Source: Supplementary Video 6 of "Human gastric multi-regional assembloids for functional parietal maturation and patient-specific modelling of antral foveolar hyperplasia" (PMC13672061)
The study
The authors grow epithelial organoids from paediatric stomach biopsies of three regions (fundus, body, antrum) and let them fuse in floating collagen I gel, in that order, into one tube, the multi-regional assembloid (MRA). They test its regional identity and function.

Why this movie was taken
It belongs to a live acid-secretion assay. Live MRAs were cut in half lengthwise and stained with acridine orange (10 µM), a dye whose emission shifts from green (500–550 nm) towards red (600–650 nm) when pH is about 3.5 or lower. This MRA received histamine (100 µM), an acid secretion stimulator, plus omeprazole (100 µM), a proton pump inhibitor; the protocol gives omeprazole for 1 h beforehand. Companion videos show control and histamine alone. Three panels, left to right: fundus, body, antrum. Images every 10 min; total duration of this file is not stated and no clock is printed. The scale bar has no stated length.

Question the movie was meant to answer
With both drugs present, does the red-to-green signal change over time, and does it differ between regions?

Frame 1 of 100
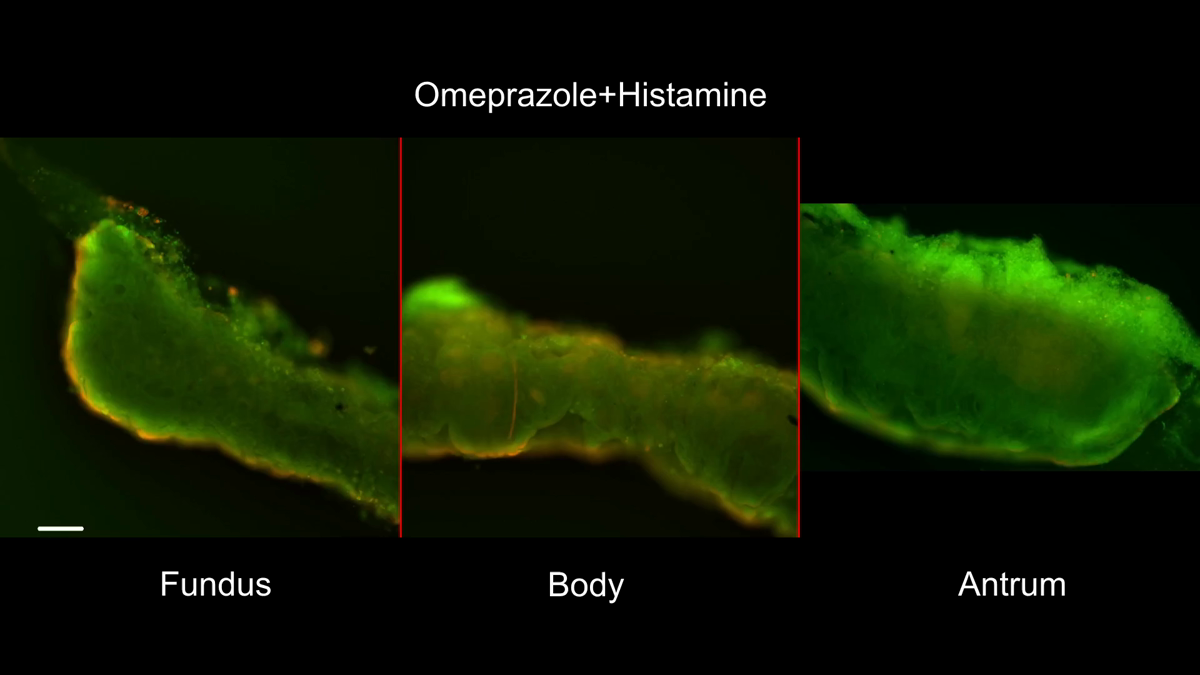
The living gastric epithelium here is one fused tube with fundus, body and antrum identities, cut open lengthwise so that drugs and dye can reach it. In the native stomach, the fundus and body carry most of the parietal cells. Histamine acts on their H2 receptors and raises cAMP, which brings H+/K+-ATPase from internal vesicles to the secretory membrane, where it exchanges protons for potassium. Antral glands mainly make mucus and gastrin and have few parietal cells. Omeprazole becomes active in acid and covalently blocks the pump, so the assay asks whether histamine can still drive acidification, and where.

At the start, all three regions emit mostly in the non-acid band. Acid-shifted emission is already present as a rim along the fundus margin, as a rim and faint patches in the body, and more weakly along one antral edge and within the antrum. The antrum's opposite, ragged edge is strongly bright in the non-acid band, probably from dense dye uptake by cells or debris.

This baseline does not demonstrate secretion: acridine orange also concentrates in lysosomes and binds RNA, and tissue thickness or damaged cells could strengthen the rims. Change from here within each region will be more informative than initial differences between them.

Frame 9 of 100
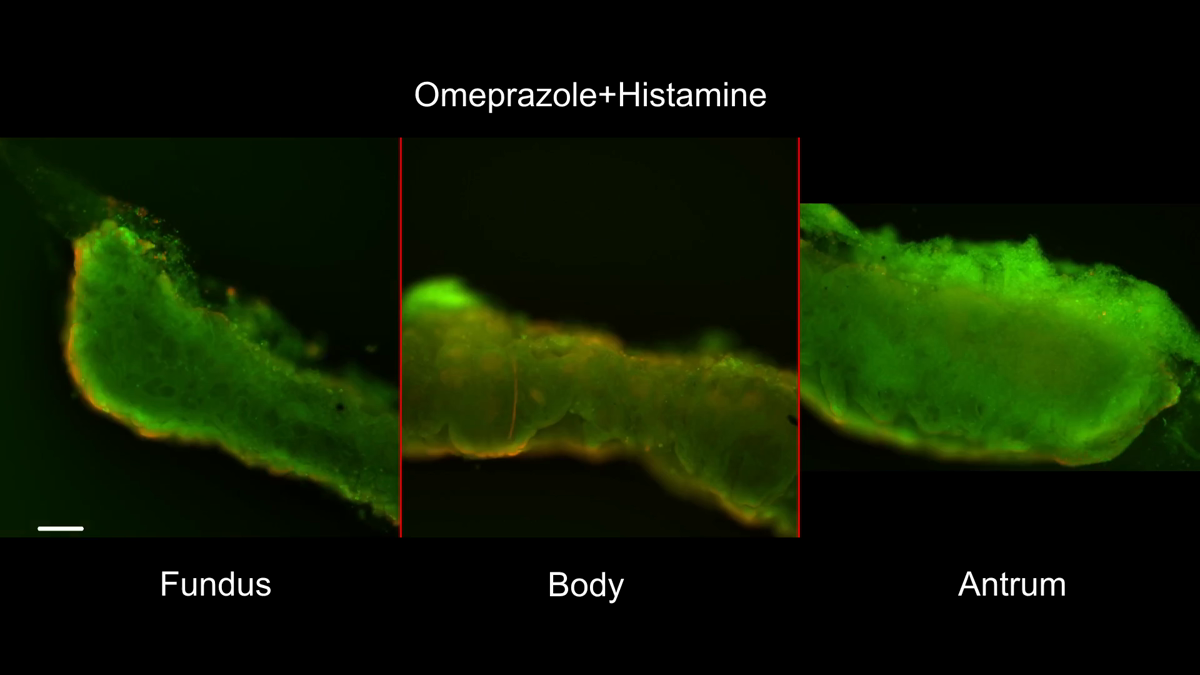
The epithelium shows no shared acid response to histamine with omeprazole present: the fundus moves away from acid-shifted emission, while the antrum brightens in both bands. In the fundus interior and margin, acid-shifted emission falls by about a quarter, and the interior gains about as much in the non-acid band. The fluid loses acid-band signal too, enough to explain roughly half of the interior's loss but not all of the margin's. The margin remains the most acid-shifted part. The antral wall gains slightly more in the acid-shifted band than in the other, and its two faint acid-shifted patches stand out less because the tissue around them has brightened.

Each of these changes is one step between two successive pictures, and the body has not been imaged again yet, so no rate can be read. The fundus change fits blocked H+/K+-ATPase: histamine could still raise cAMP in parietal cells without protons reaching the lumen. The antrum, with few parietal cells expected, more probably took up more dye into its thick wall, bound to nucleic acids and gathered in lysosomes. Different exposure or display could add to both. The persistent rims may be lysosomal or damaged-cell dye, or residual acid.

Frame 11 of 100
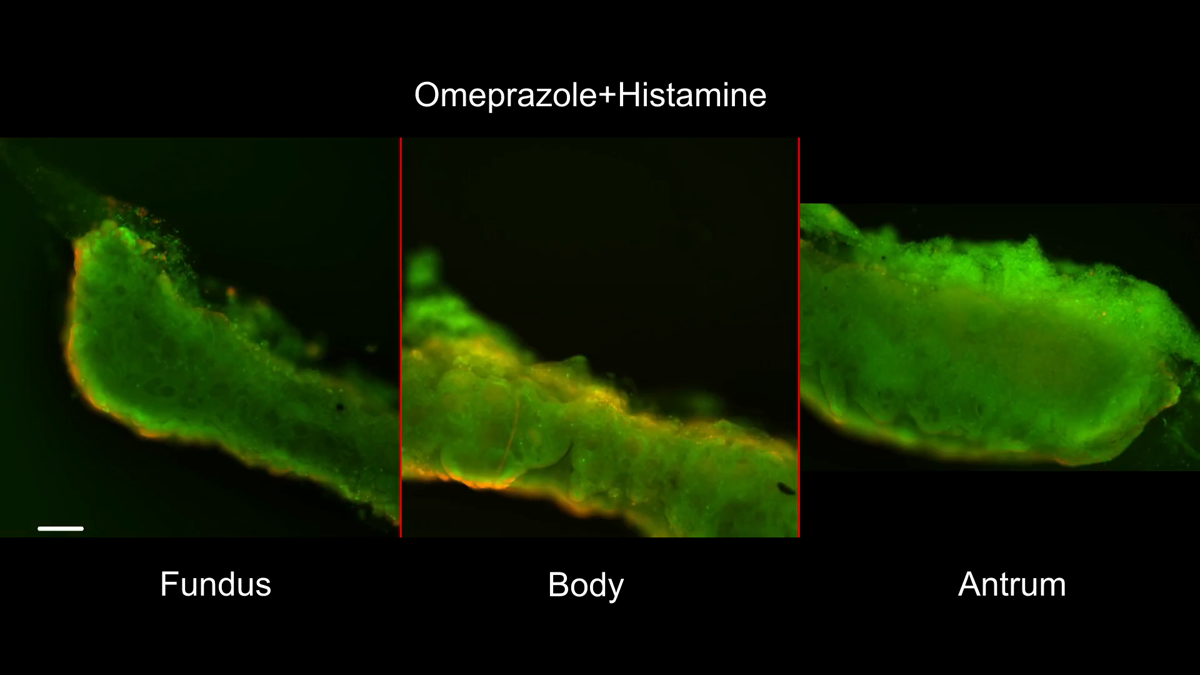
The body segment shifts and tilts by about 11 degrees as a single piece, and its cells now emit more strongly, but this is not good evidence of renewed acid secretion. The same rounded epithelial folds and fine fibre-like strand remain recognisable, turned together, so the tissue probably slipped or settled rather than remodelled. This is the body's first new picture, so the turn may have been gradual; an epithelium without a muscle layer would not be expected to drive it.

The interior of the body wall gains about half in the non-acid band and only about a fifth in the acid-shifted band, while its margins brighten by about half in both and keep their balance. Parietal cells escaping omeprazole should instead raise acid-shifted emission relative to non-acid emission, especially in glands or lumen. The sharper folds suggest that a different tissue depth is now in focus, enough to explain much of the brightening, though added dye uptake is possible. The fundus and antrum have not been imaged again here, so they cannot show whether the regions respond together. Body signal should be compared with this new position from here on.

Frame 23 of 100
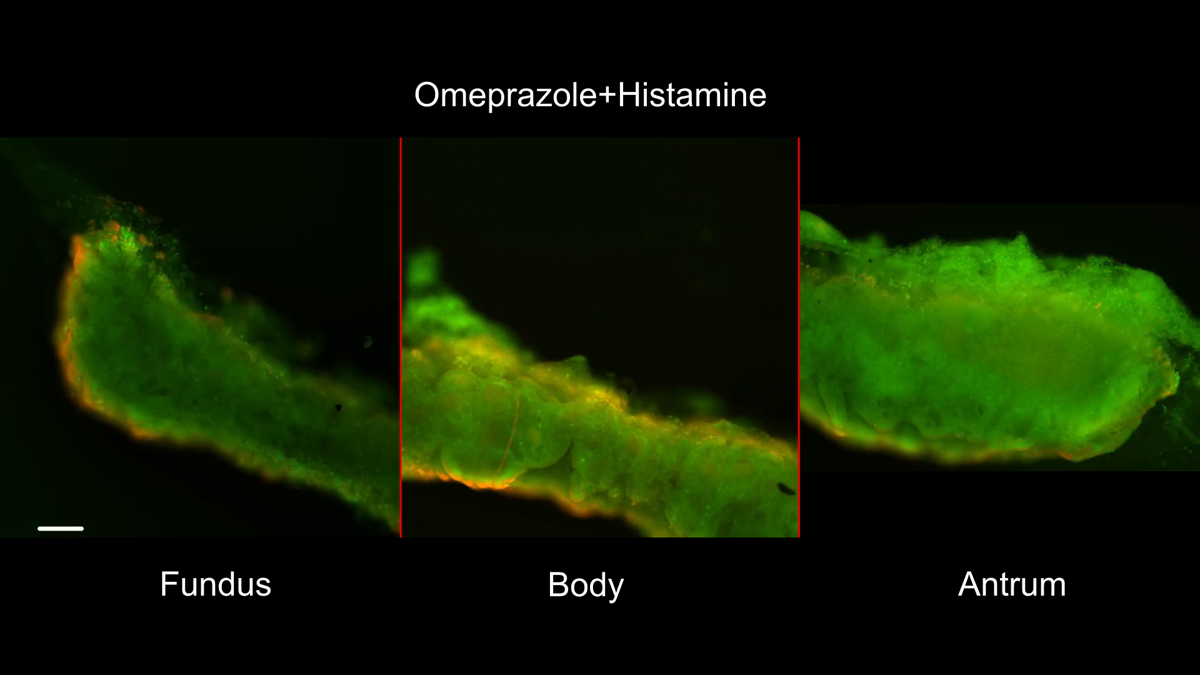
The epithelium still shows no clear acid response to histamine: the fundus and antrum each change once, in ways that focus and background can explain. Parietal cells escaping pump block should raise acid-shifted emission itself, with fundus and body leading; the body has no new picture here.

The fundus wall and margin lose non-acid emission together with the fluid around them, while acid-shifted emission hardly changes, so the margin and the cell clusters at its tip look relatively more acid-shifted. The margin also blurs and moves slightly outward, so a focus change or less out-of-focus dye light could raise this balance without new protons.

The antrum turns by about 4 degrees, and a loose strand beside its rounded end is carried along, so the tissue probably settled or moved with its surroundings. Its wall brightens slightly in both bands without changing balance, its ragged edge loses some non-acid emission, and small acid-shifted spots become distinct where the two meet and at the rounded end. The turn may have brought other cells into focus. The spots may be lysosome-rich or dying cells; their punctate pattern does not show pumped luminal acid.

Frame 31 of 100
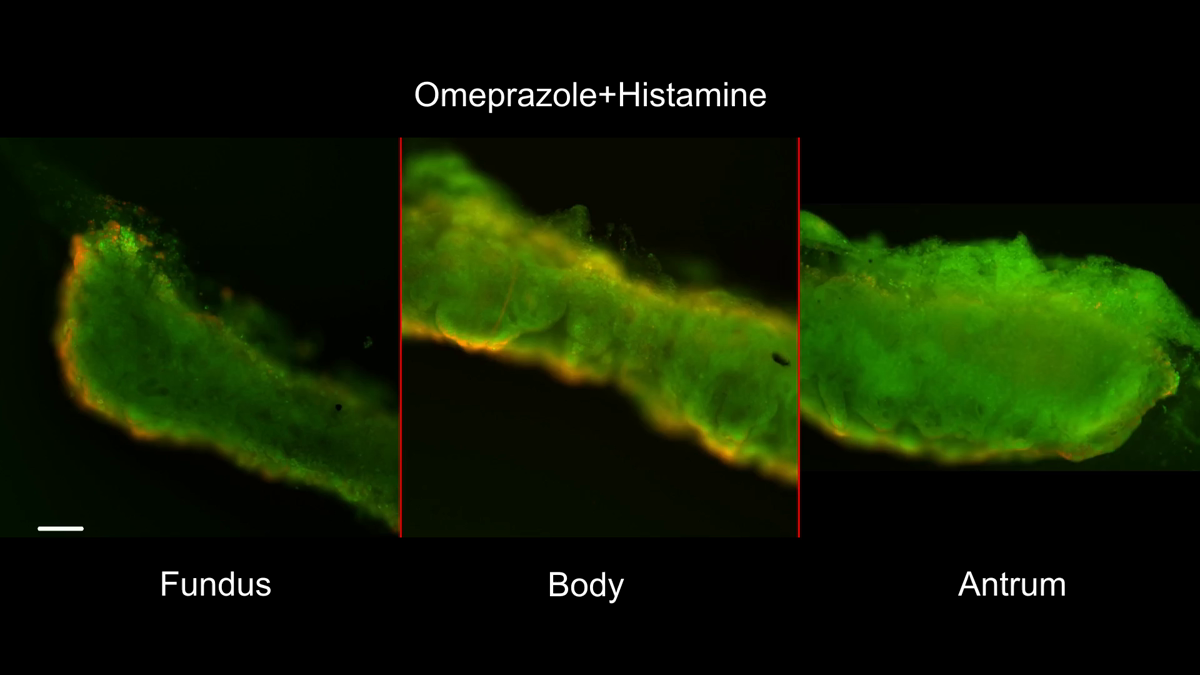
The body segment moves again as one piece, by about a third of the imaged field, and its cells show no sign of having begun to secrete acid. The same rounded folds and fine strand travel together, and so does a loose flap outside the far margin. The whole preparation therefore probably floated or was re-centred, though a flap still attached to the tissue would also follow it. A coordinated contraction is unlikely in an epithelium without muscle, and a single new picture cannot say how fast the move was.

The far margin of the body wall blurs and loses its distinct acid-shifted spots, while loose cells or debris alongside it sharpen, so a different depth is in focus and the fading cannot be credited to omeprazole. The balance of emission along the margins is unchanged. The opposite rim stays acid-shifted along the fold, and its continuation is only now in view, which is not new acidification. Because this rim travels with the tissue, its dye belongs to the tissue edge, perhaps in lysosomes or damaged surface cells.

The fundus and antrum have no new picture here, so they say nothing about a regional histamine response. Body comparisons need a new baseline from here.

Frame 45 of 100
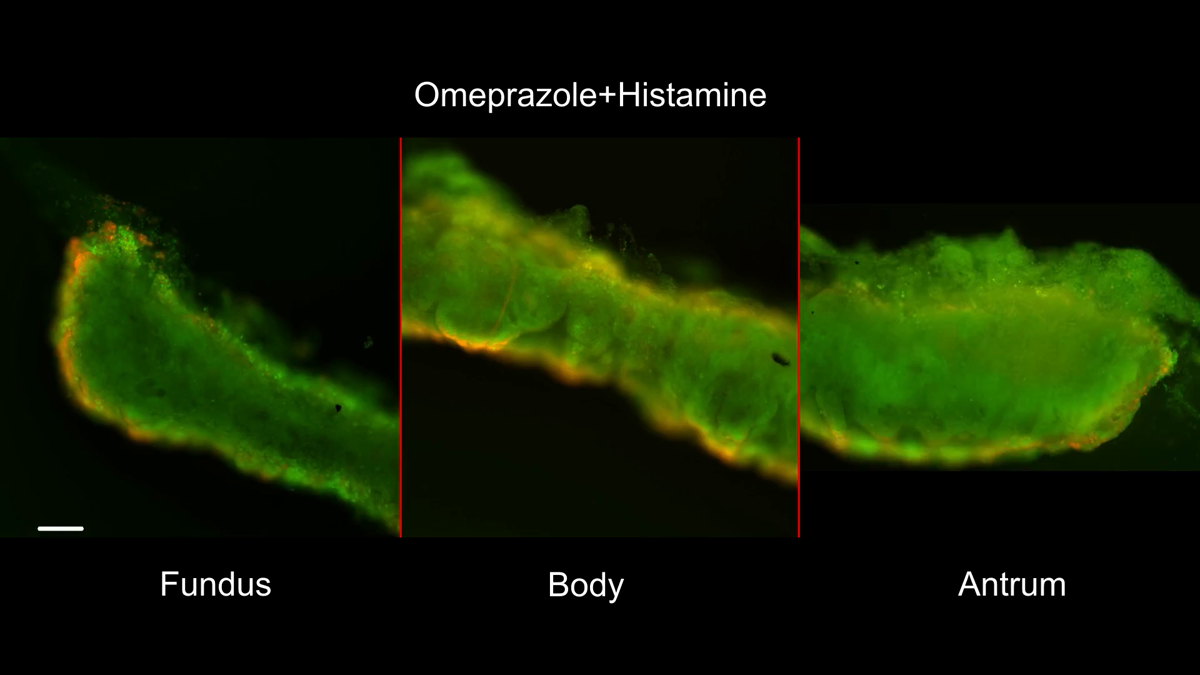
The antrum now makes the clearest move toward acid-shifted emission so far, while the fundus gains non-acid emission and the body is not imaged again. In the antral wall acid-shifted emission rises by about a quarter, both inside and along the margin, with non-acid emission nearly level. A second picture then shows both bands slightly dimmer at almost the same balance. Spots along the rounded end stand out among small cell outlines, and the ragged edge loses non-acid emission. The segment turns by a few degrees at each step.

If pump block were failing, the fundus and body should lead, because they normally carry most of the parietal cells. A rise across the whole antral wall that does not continue is better explained by a new focal plane, altered detection or dye gathering in lysosomes than by secretion; the spots may be acidic lysosomes or dying cells.

The fundus margins, especially toward the body, gain about a quarter in the non-acid band and only slightly in the acid-shifted band, while the acid-shifted rim and tip clusters persist. Small cell-sized bulges now show along the rim, so focus or loosening surface cells could explain the change; it need not mean neutralisation by omeprazole.

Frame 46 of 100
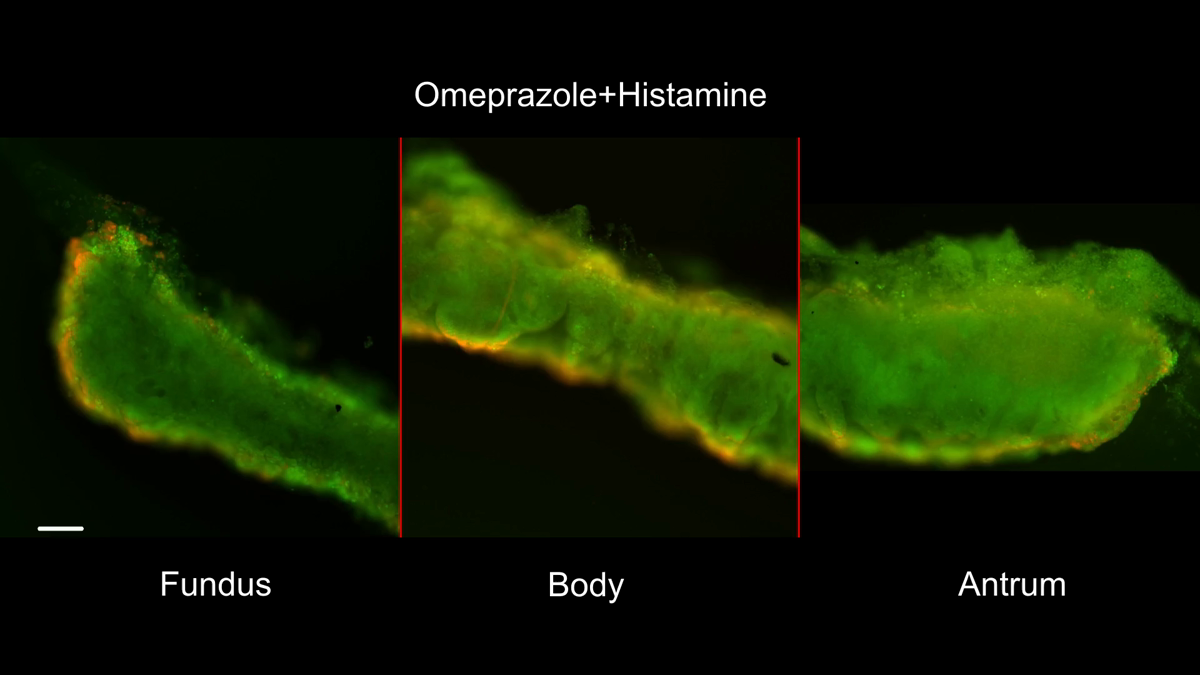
The acid state of the epithelium cannot have visibly changed here, because none of the three regions is imaged again between these two frames. The fundus keeps its acid-shifted rim and tip clusters, the body its rims and folds, and the antrum its spotted rounded end, simply because the same pictures are still being shown. The stillness says nothing about whether H+/K+-ATPase is blocked or whether dye stays inside the spotted cells.

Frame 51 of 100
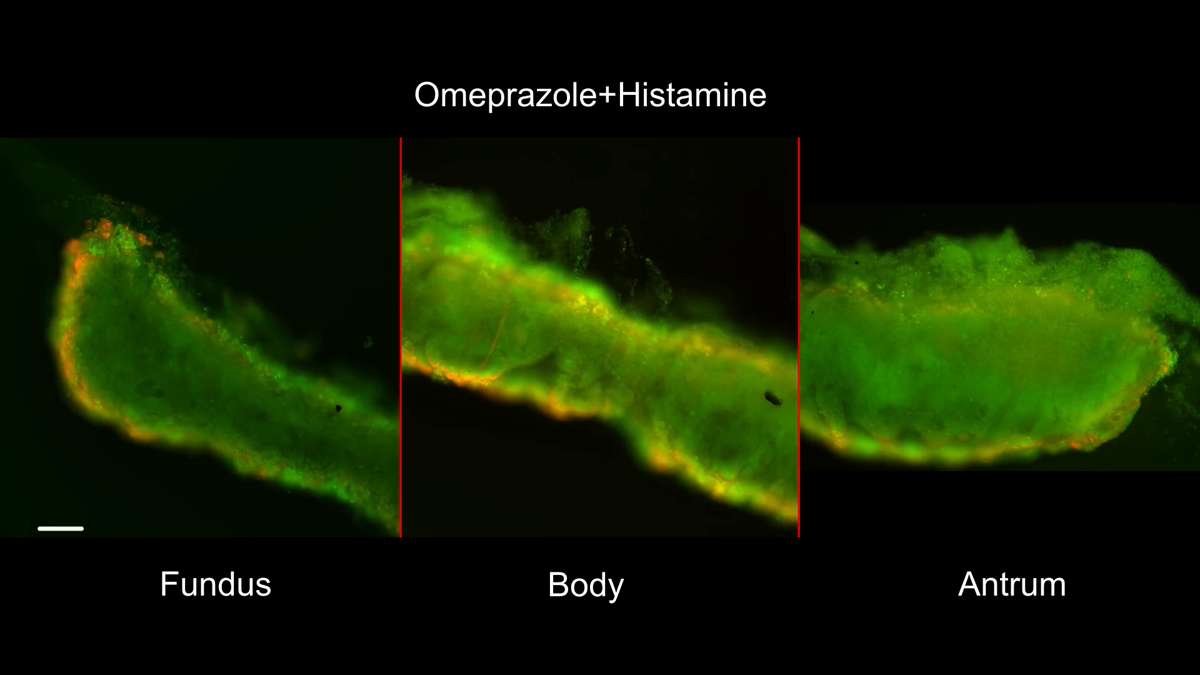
The body segment moves again with its folds and fine strand keeping their arrangement, and its cells give no sign of escaping pump block. The loose strands of cells or debris beside the far margin stay almost in place, so the tissue itself slid past its surroundings, probably by settling. Along both margins, non-acid emission rises by about a quarter and acid-shifted emission much less, so stretches of rim that looked strongly acid-shifted now look mixed, with a non-acid fringe outside them. Parietal cells resuming H+/K+ exchange should push the balance the other way.

The shift is not proof of neutralisation either. Small rounded clusters on the far margin become clearer, while parts of the wall soften, so tilting has probably brought different depths into focus. The clusters emit in both bands; they could be surface cells with dye-filled lysosomes, and nothing here identifies them as parietal cells.

The fundus is also imaged again and hardly changes: its rim stays acid-shifted and its interior level. With histamine and omeprazole both present, that is the result pump block predicts, though few or unresponsive parietal cells would give it too. The antrum has no new picture.

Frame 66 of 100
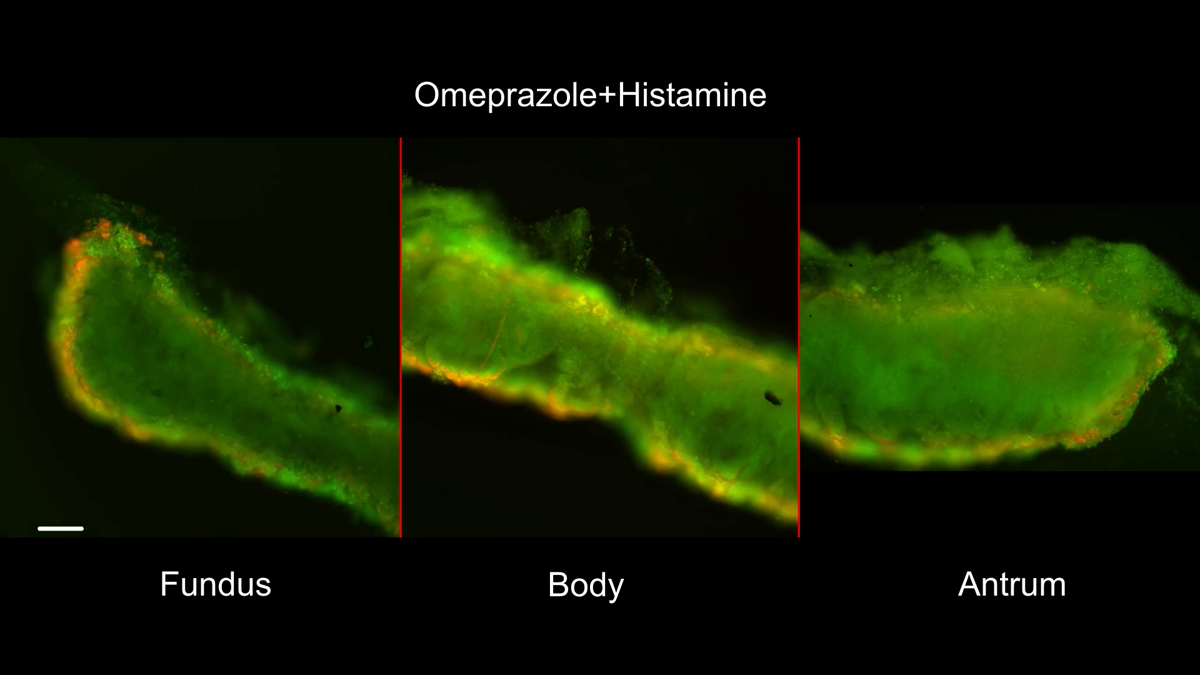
The epithelium still shows no histamine-driven acidification in the regions imaged here; the body has no new picture. Parietal cells escaping pump block should raise acid-shifted emission in fundus and body first.

In the antrum, acid-shifted spots at the rounded end become more distinct and somewhat more numerous. They sit among small rounded, cell-like outlines, and the once smooth edge there becomes scalloped, while the segment turns slightly again. The wall itself dims a little in the non-acid band with its acid-shifted emission nearly level. Edge cells may be rounding up and loosening, or a small tilt may have exposed more of the same spotted cells. Their dye may lie in acidic lysosomes or dying cells; no acid-shifted signal spreads into the wall or surrounding fluid.

The fundus interior and rim gain some acid-shifted emission, but the fluid around them gains the same amount, and non-acid emission hardly changes. A raised background or display level explains this better than proton secretion, which should brighten glands or lumen more than fluid far from the tissue.

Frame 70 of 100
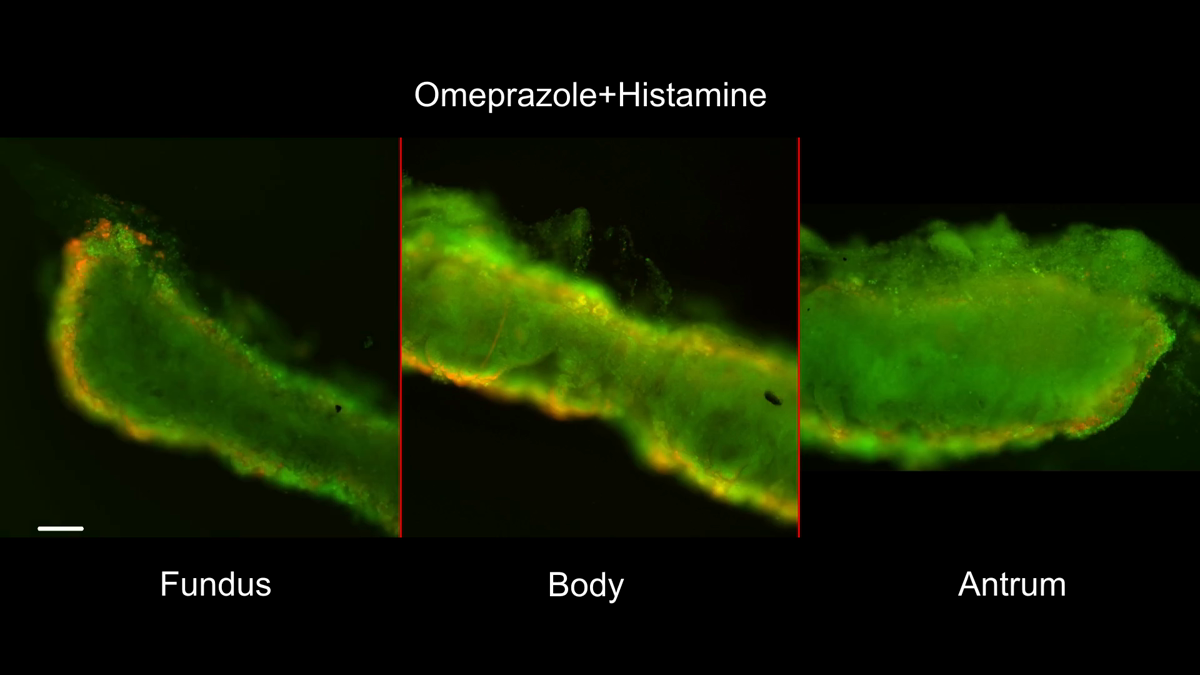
The antrum shifts a short way as one piece toward its ragged side, and its cells show no new acidification. The bright specks, the ragged edge and the acid-shifted clusters at the rounded end travel together, and a loose strand beside the rounded end follows, so the segment was probably carried with its surroundings or re-centred rather than contracted. Non-acid emission rises by nearly a tenth in the wall and margin, and acid-shifted emission falls by about as much. At the rounded end, the ring-like acid-shifted outlines soften and partly merge, while a fringe of small, cell-sized bodies outside them becomes clearer in the non-acid band.

Different depths are therefore probably in focus, so the weaker spots need not mean that acidic compartments were neutralised. Because the spotted patches keep their places in the moving tissue, their dye is held by attached cells, which still fits lysosomes or dying cells better than acid in the fluid. The fringe may be edge cells rounding up.

The fundus and body have no new picture here, so the regions where parietal cells would be expected are not tested in this interval.

